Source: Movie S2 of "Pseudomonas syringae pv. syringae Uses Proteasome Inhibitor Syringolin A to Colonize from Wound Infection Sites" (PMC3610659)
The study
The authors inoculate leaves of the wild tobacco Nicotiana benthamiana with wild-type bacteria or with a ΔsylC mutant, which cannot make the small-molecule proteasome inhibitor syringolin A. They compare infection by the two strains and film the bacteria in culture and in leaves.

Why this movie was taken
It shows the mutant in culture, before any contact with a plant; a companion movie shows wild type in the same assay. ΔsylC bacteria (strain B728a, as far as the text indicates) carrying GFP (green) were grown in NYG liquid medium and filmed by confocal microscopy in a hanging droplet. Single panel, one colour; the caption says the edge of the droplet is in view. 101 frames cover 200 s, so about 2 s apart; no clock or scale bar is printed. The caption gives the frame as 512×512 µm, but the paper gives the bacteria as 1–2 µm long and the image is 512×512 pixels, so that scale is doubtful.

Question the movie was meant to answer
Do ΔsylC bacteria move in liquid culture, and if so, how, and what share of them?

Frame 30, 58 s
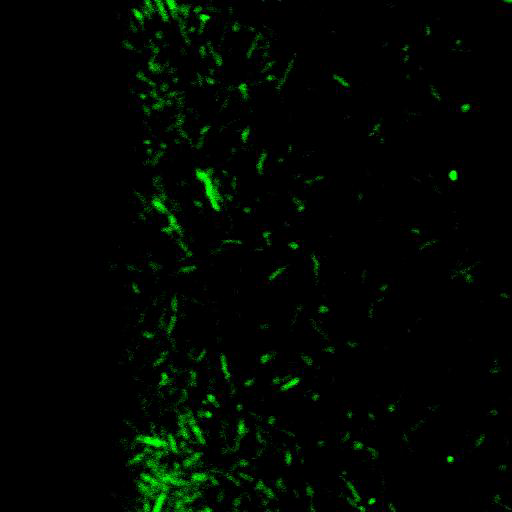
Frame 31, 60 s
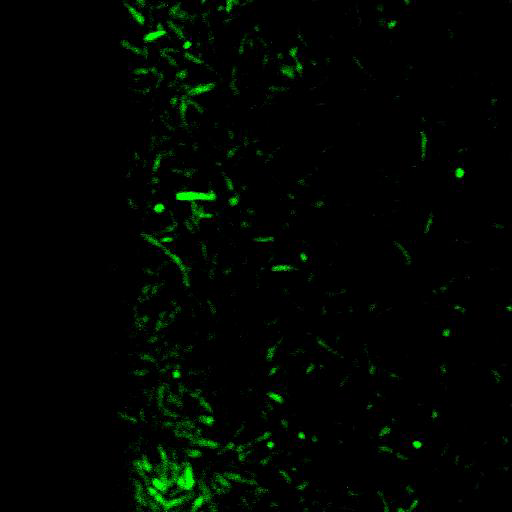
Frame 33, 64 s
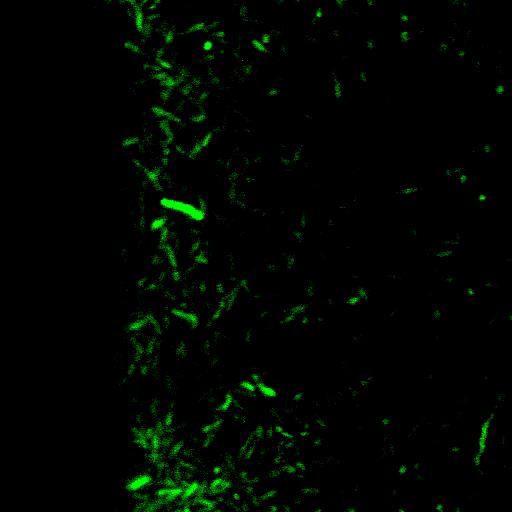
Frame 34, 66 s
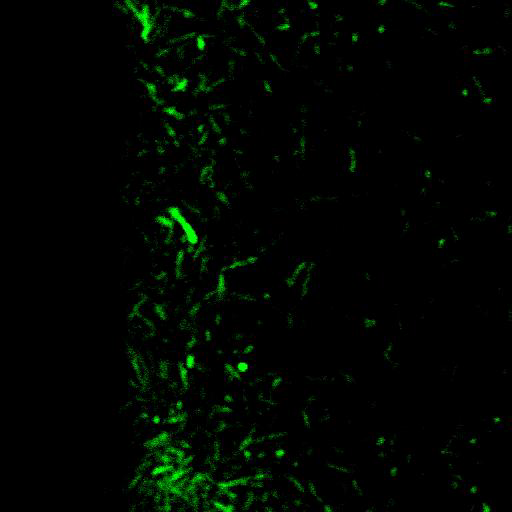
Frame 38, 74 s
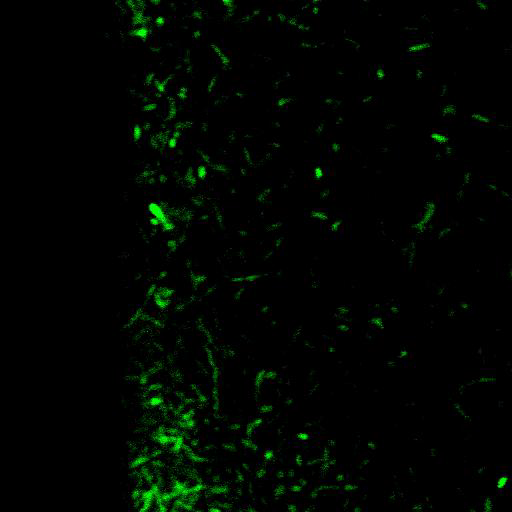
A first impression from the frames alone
Sightings of the long body line up on one slow path: along the edge toward the crowded end, then away from the edge. The notes treat the long bodies at 58-94, 124-140, 166-178 and 190-200 s as possibly unrelated. In order, their positions form a progression. The body is in the middle of the band at 58-84 s, nearer the crowded end at 86-92 s, and perhaps farther along at 102 s. It lies beside the crowded end at 124-136 s, and clearly farther from the edge at 166-176 s and again at 194-200 s. By eye, the net path is about six body lengths along the edge in roughly a minute, then about four lengths inward. One body leaving and re-entering focus explains this more simply than four unrelated ones. Its rocking and reversals would sit on top of a slow net drift. Inference: the body may act as a passive tracer of a weak circulation in the droplet that the fast swimmers hide. Such a current could also help feed the crowded end. Chance wandering in stirred liquid, or several filaments, remain possible because of the gaps in focus.

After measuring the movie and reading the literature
Long bacterium wanders; one-way current not shown
A long, bright bacterium, possibly the same one coming in and out of focus, is seen again and again near the edge of one droplet of swimming bacteria, but in only two of its four sightings does it head towards the crowded end, so random stirring by the swimmers explains most of it and a hidden current is neither shown nor excluded.

The tests that would decide this, tracer beads, focal stacks and a sealed droplet, cannot be run on this movie, and the neighbour tests that could be run are inconclusive.

In this droplet of short swimming bacteria a long bright body keeps reappearing near the edge. The first reader proposed one body on one slow path, along the edge to the crowded end and then inward, tracing a weak circulation.

The sightings are real. At 58-94 s the body is followed for 19 consecutive frames; it returns at 124-140, 166-178 and 190-200 s, lower and then farther from the edge. The edge does not move. Best-focused lengths are 46-55 px, against 16 px for ordinary compact cells. Strict detections make up six separate appearances, five in this zone and never two at once. That favours one body without proving it: later views are thinner, one detection at 42 s is far away, and dim long shapes lie beside the body. The wild-type culture shows none, where 178 of 180 pasted copies were recovered at native brightness but 80 of 180 after scaling. One movie per strain says nothing about the mutation.

The one-way path is weaker. A matching body at 38 s already lies nearer the crowded end than the 58-s sighting. Only two of four sightings head towards that end; mean step is 1.1 +/- 2.4 px per frame. Most of the advance falls in the unseen 96-124 s gap. Inward, all four sightings have positive slopes, though the mean step (2.4 +/- 1.8 px) is not clearly above zero.

A driftless walk built from the body's own steps covers three of four gaps, but not easily the 163 px at 96-124 s (p 0.007-0.016), nor the whole path (p 0.01-0.02). Those tests are post hoc. A spell of transport, or a second long cell, would explain it. Neighbours give mixed signals. Mid-band density shifts 7 px in 4 s towards the crowded end. Compact cells show no drift along the edge; in the lower inner region they move inward, 5.2 +/- 1.8 px per frame, but mainly before the body arrives, and density there points the other way. Precision is poor. Crowding fluctuates without growing.

Best account (inference): a filamentous or chained cell stirred by swimmers and crossing the focal plane. The source passages read and Fig 9 report only motile fractions. Superdiffusive wandering of elongated non-motile bacteria among swimmers is published (PMC10893016); this adds one example at a droplet edge. A hidden current is neither shown nor excluded. Interest is low.

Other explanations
1) Two or more long cells, ~27%. For: the over-large 96-124 s gap; thinner later views; f22 object 223 px from the f20 one 4 s later; dim long shapes beside the body. Against: never two strict detections at once; similar lengths.
2) One body carried by a weak circulation, ~12%. For: end-to-end displacement exceeds the driftless walk; 4 of 4 sightings slope inward; with the body masked, a mid-band density peak shifts +7 px towards the crowded end at 4 s (5-95% about +1 to +12), 1 of 20 region-lag tests; compact cells in the lower inner region move inward, +5.2 +/- 1.8 px/frame, and in the lower band towards the edge, -2.7 +/- 1.2. Against: that inward signal comes from f30-62 (+6.5 +/- 2.1), before the body was there, and is absent at f62-101 (-2.0 +/- 4.5, excess of 0.4 pairs); density peaks in the same region point the other way (-12 to -14 px at 6-8 s); along the edge compact cells give -2.2 +/- 1.8 (middle) and -0.7 +/- 1.2 (lower) px/frame. Inconclusive: many region and time splits, a 12-px limit that biases to zero, and a 5-95% range of -11 to +4.5 in the band before any drift is injected, so the ~4 px/frame needed is not excluded.
3) Current feeds the crowded end, ~3%: bottom-band occupancy fluctuates (0.10, 0.15, 0.10, 0.15, 0.09) without growth.
4) Raster-scan streaks of swimmers, ~2% for the main body, which persists 19 frames in several orientations; likely for single-frame dim shapes (f4, f45, f61).
5) Stage drift, <1%: fixed edge.

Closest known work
Nearest: PMC10893016 (opened): elongated non-motile fluorescent E. coli of varied lengths in concentrated swimming B. subtilis in a thin sealed chamber; superdiffusive motion, diffusion rising with swimmer density and falling with rod length. Same: a long rod stirred by swimming bacteria. Differs: controlled rods, another species, no droplet edge. What is left as new: only this one example, in P. syringae at a droplet edge.
PMC11509676 (opened): beads near an air-water interface in S. marcescens show enhanced diffusion. Same: passive object stirred by swimmers; differs: spheres.
PMC6494804 (opened): vortices and inward micro-jets near the contact line of evaporating nanoparticle drops; it cites Kasyap et al. 2014 on bacterial collective motion near such a line (not opened). Relevant to the circulation rival; no bacteria measured.
PMC3538555 (opened): P. putida becomes filamentous at low shaking speed, so long Pseudomonas cells in culture are known; no tracer motion in the passages returned.

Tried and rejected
Drift of compact cells by excess pair displacements: mixed, no consistent drift along the edge, inward in one region for part of the time; poor precision when drift was injected. Masked density correlation: mid-band shifts, with wide ranges at longer lags, and the inner and open regions give peaks of inconsistent sign. An unmasked version is unsafe because the body contributes. Local co-motion near the body: 2 usable pairs, discarded. First size script failed on a typing error and was rerun; first correlation script returned nothing and was rerun. Late frame lists were truncated; a check supplied them. Track positions mix detected centroids and a few by eye. Positions are in pixels because the printed scale is doubtful.

